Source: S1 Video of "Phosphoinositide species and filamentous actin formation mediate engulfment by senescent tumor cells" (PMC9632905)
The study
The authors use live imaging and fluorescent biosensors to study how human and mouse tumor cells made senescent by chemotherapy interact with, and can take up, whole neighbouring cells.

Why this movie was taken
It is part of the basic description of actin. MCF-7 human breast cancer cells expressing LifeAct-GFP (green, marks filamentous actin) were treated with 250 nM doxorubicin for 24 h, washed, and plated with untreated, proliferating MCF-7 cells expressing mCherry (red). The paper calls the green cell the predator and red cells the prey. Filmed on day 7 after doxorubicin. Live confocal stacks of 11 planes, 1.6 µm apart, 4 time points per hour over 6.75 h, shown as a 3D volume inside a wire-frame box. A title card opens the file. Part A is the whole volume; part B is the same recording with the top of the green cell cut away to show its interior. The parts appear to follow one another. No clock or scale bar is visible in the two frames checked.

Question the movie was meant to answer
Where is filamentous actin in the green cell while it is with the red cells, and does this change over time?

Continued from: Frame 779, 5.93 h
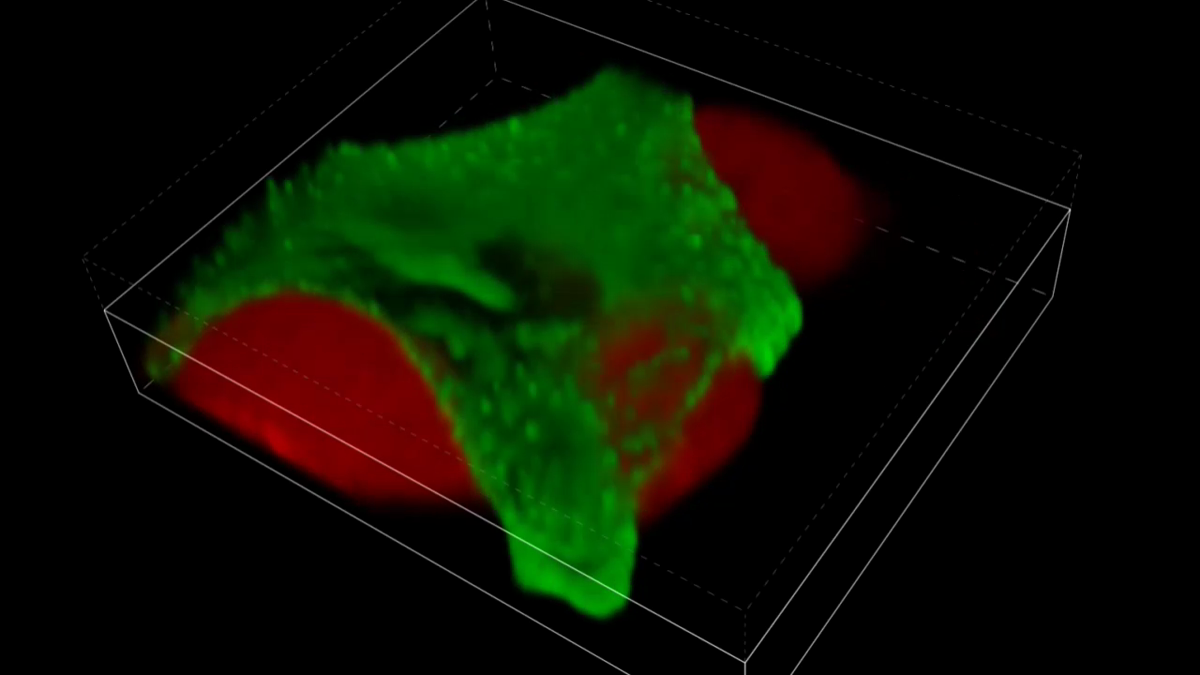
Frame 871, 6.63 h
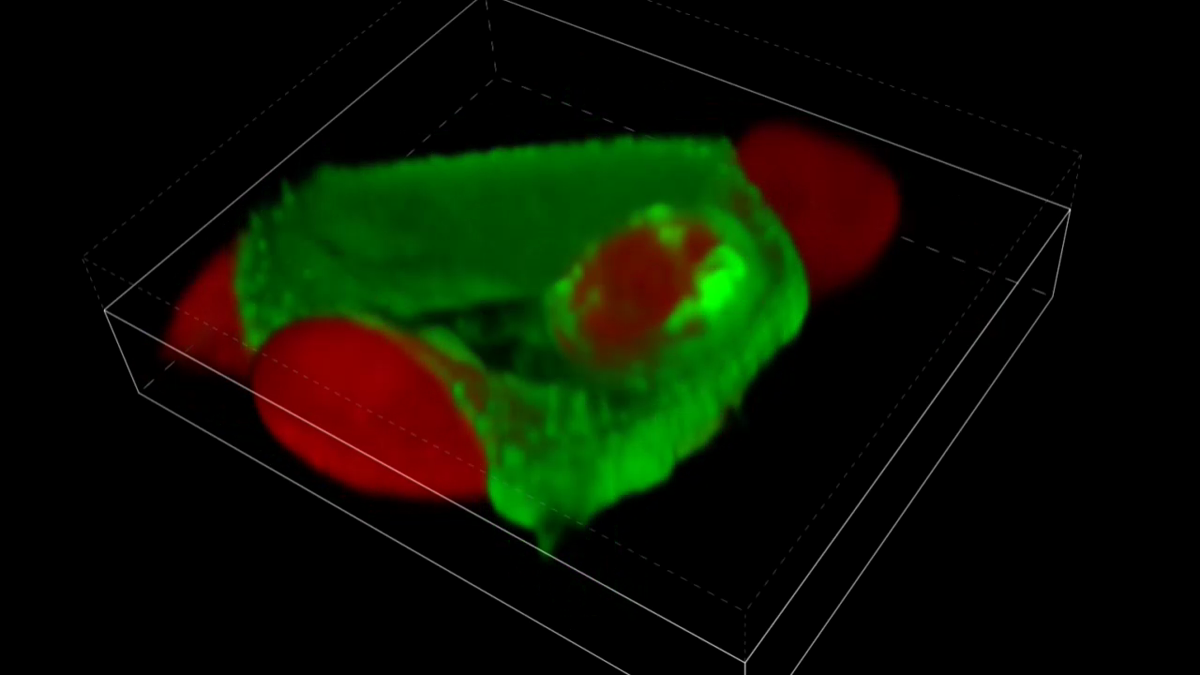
The senescent cell draws the middle neighbour beneath and into its body. The exposed mCherry crescent holds its size at first, then disappears in three steps by about 6.40 h, as the neighbour's outer edge moves inward under a nearly stationary rim; the rim thickens and extends afterwards. The senescent cell has grown tall enough for the cut to open it here, exposing an mCherry oval inside the outline with senescent material on every side visible at this level. It is probably the upper part of the same neighbour, since it appears while the crescent is still outside. This is better evidence of engulfment than the whole view, but a neighbour that is roofed over and still open below would look the same.

Filamentous actin borders the oval unevenly, and from the moment the oval opens it is concentrated on the side facing the lobe and closing rim, where a thick patch persists. Because only the senescent cell carries LifeAct, this actin belongs to the engulfing cell, consistent with a phagocytic-like cup nearing closure. The whole view also brightened at this site over the same time points, so the patch is not just exposure by the cut.

Meanwhile the stalk's foot retracts to a spike as the covering margin thickens. The neighbour on the opposite flank rounds up but stays outside, so engulfment is selective.

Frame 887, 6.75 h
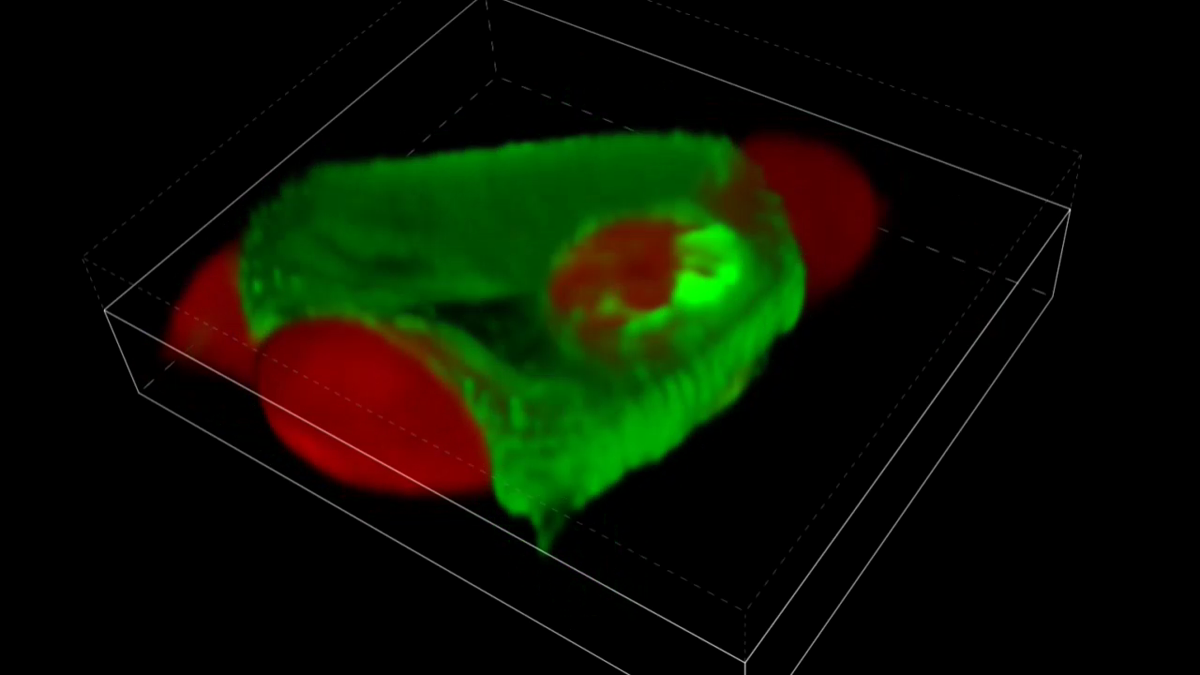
The senescent cell keeps the middle neighbour inside its outline and further concentrates filamentous actin on one side of it. In the single 15 min step of this interval, the bright LifeAct already on the oval's outer side, toward the farther neighbour, nearly doubles in area and fills into a thick cap with a small slot, while most patches on the opposite side fade. A streak also extends along the side facing the covering margin. Actin therefore persists and becomes still more lopsided, rather than forming an even shell. The cap could be branched actin sealing the last part of a cup, or a contractile patch pressing on the enclosed cell; it may also overlie some mCherry, making the oval look narrower.

The covering margin stays thick and ribbed but draws back slightly, as if the senescent cell tightens around what it has covered. A trace of mCherry remains at its edge, so complete closure is unproven. The enclosed mCherry has not broken up, so digestion is not shown. The farther neighbour gains a mixed mCherry–LifeAct zone at the senescent cell's corner, probably renewed overlap, but remains largely outside, as does the neighbour on the opposite flank.

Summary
A doxorubicin-treated, presumably senescent MCF-7 cell meets proliferating mCherry neighbours and draws one in. Labels span two showings of one recording (A, 0.50–3.31 h; B, 3.95–6.75 h), so they are not elapsed times. Each showing contains the same 26 visible time points, so at four per hour real intervals are roughly 2.2 times longer than the labels.

The senescent cell starts spread, with LifeAct in surface puncta and one thick marginal band (0.50–0.59 h; replay 3.95–4.02 h). Neighbours round up against it and its margin becomes concave (0.91 h; 4.34 h). The cell narrows into a stalk, then its actin-beaded margin climbs over the middle neighbour, the large flank cell of the first frames (1.60–2.48 h; 5.03–5.93 h). The last exposed part then slips inward beneath an almost stationary rim within about 45 min of cell time (about 2.7–3.0 h; 6.2–6.4 h), after which a ribbed band thickens there and the stalk's foot retracts. The cutaway shows that neighbour inside the senescent outline, bordered on one side by dense actin (6.3–6.75 h). Branched actin probably drives the climb; pulling by the senescent cell or contraction by the neighbour better fits the final step. None of these was tested. Other neighbours stay largely outside.

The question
Partly answered. Filamentous actin in the senescent cell does change over time: from surface puncta and a margin band (0.59, 4.02 h), to a beaded line and thick wedge at the contact (2.48, 5.93 h), to a ribbed covering rim (3.31 h). As the neighbour goes under, actin gathers around it unevenly, one-sided from its first clear appearance (about 6.2–6.4 h), and fills into a thick cap (6.75 h). The cut lies above the spread cell at first and opens it only near the end, when the cell is taller. The uncut view brightens at the same site, so the cap is not just exposure by the cut, though only the cutaway shows its shape. What remains open is whether the vacuole closed underneath and how long the cap lasts. In the authors' separate still volume of an overtopped prey (S4 Video), a similar cut shows an mCherry oval ringed by LifeAct that is exposed at the bottom of the imaged stack, so an oval inside the outline is not proof of closure. This is one cell, with actin unlabelled in its neighbours.

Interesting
1. Only one neighbour is taken in, although the one on the opposite flank and the farther one also touch the senescent cell, and overlap with the farther one comes and goes. Uptake may need a surface signal, a weaker prey cortex or simply favourable geometry. Low confidence from one event. Score many contacts with prey-tension and phosphatidylserine reporters.

2. The late actin is one-sided from the start, on the enclosed cell's outer side, toward the farther neighbour. It could seal a cup, squeeze the prey or mark a vacuole being remodelled. In macrophages, Arp2/3-built actin protrusions constrict the target and myosin II helps close the cup [PMC8585483]. The asymmetry is clear; its role here is a guess. Image LifeAct with a membrane marker and a myosin II reporter at one-minute intervals, then inhibit Arp2/3 or myosin II at this stage.

3. Coverage has two phases: the rim first advances over a neighbour whose outer edge hardly moves, then that edge withdraws under a rim that hardly moves, while the stalk's foot shrinks to a spike. The order is clear in both views of this one event; who does the work in the second phase is not. The senescent cell may haul the prey in and release its foot, or the prey may contract its way in. Block myosin II separately in each cell type and label actin in the prey.

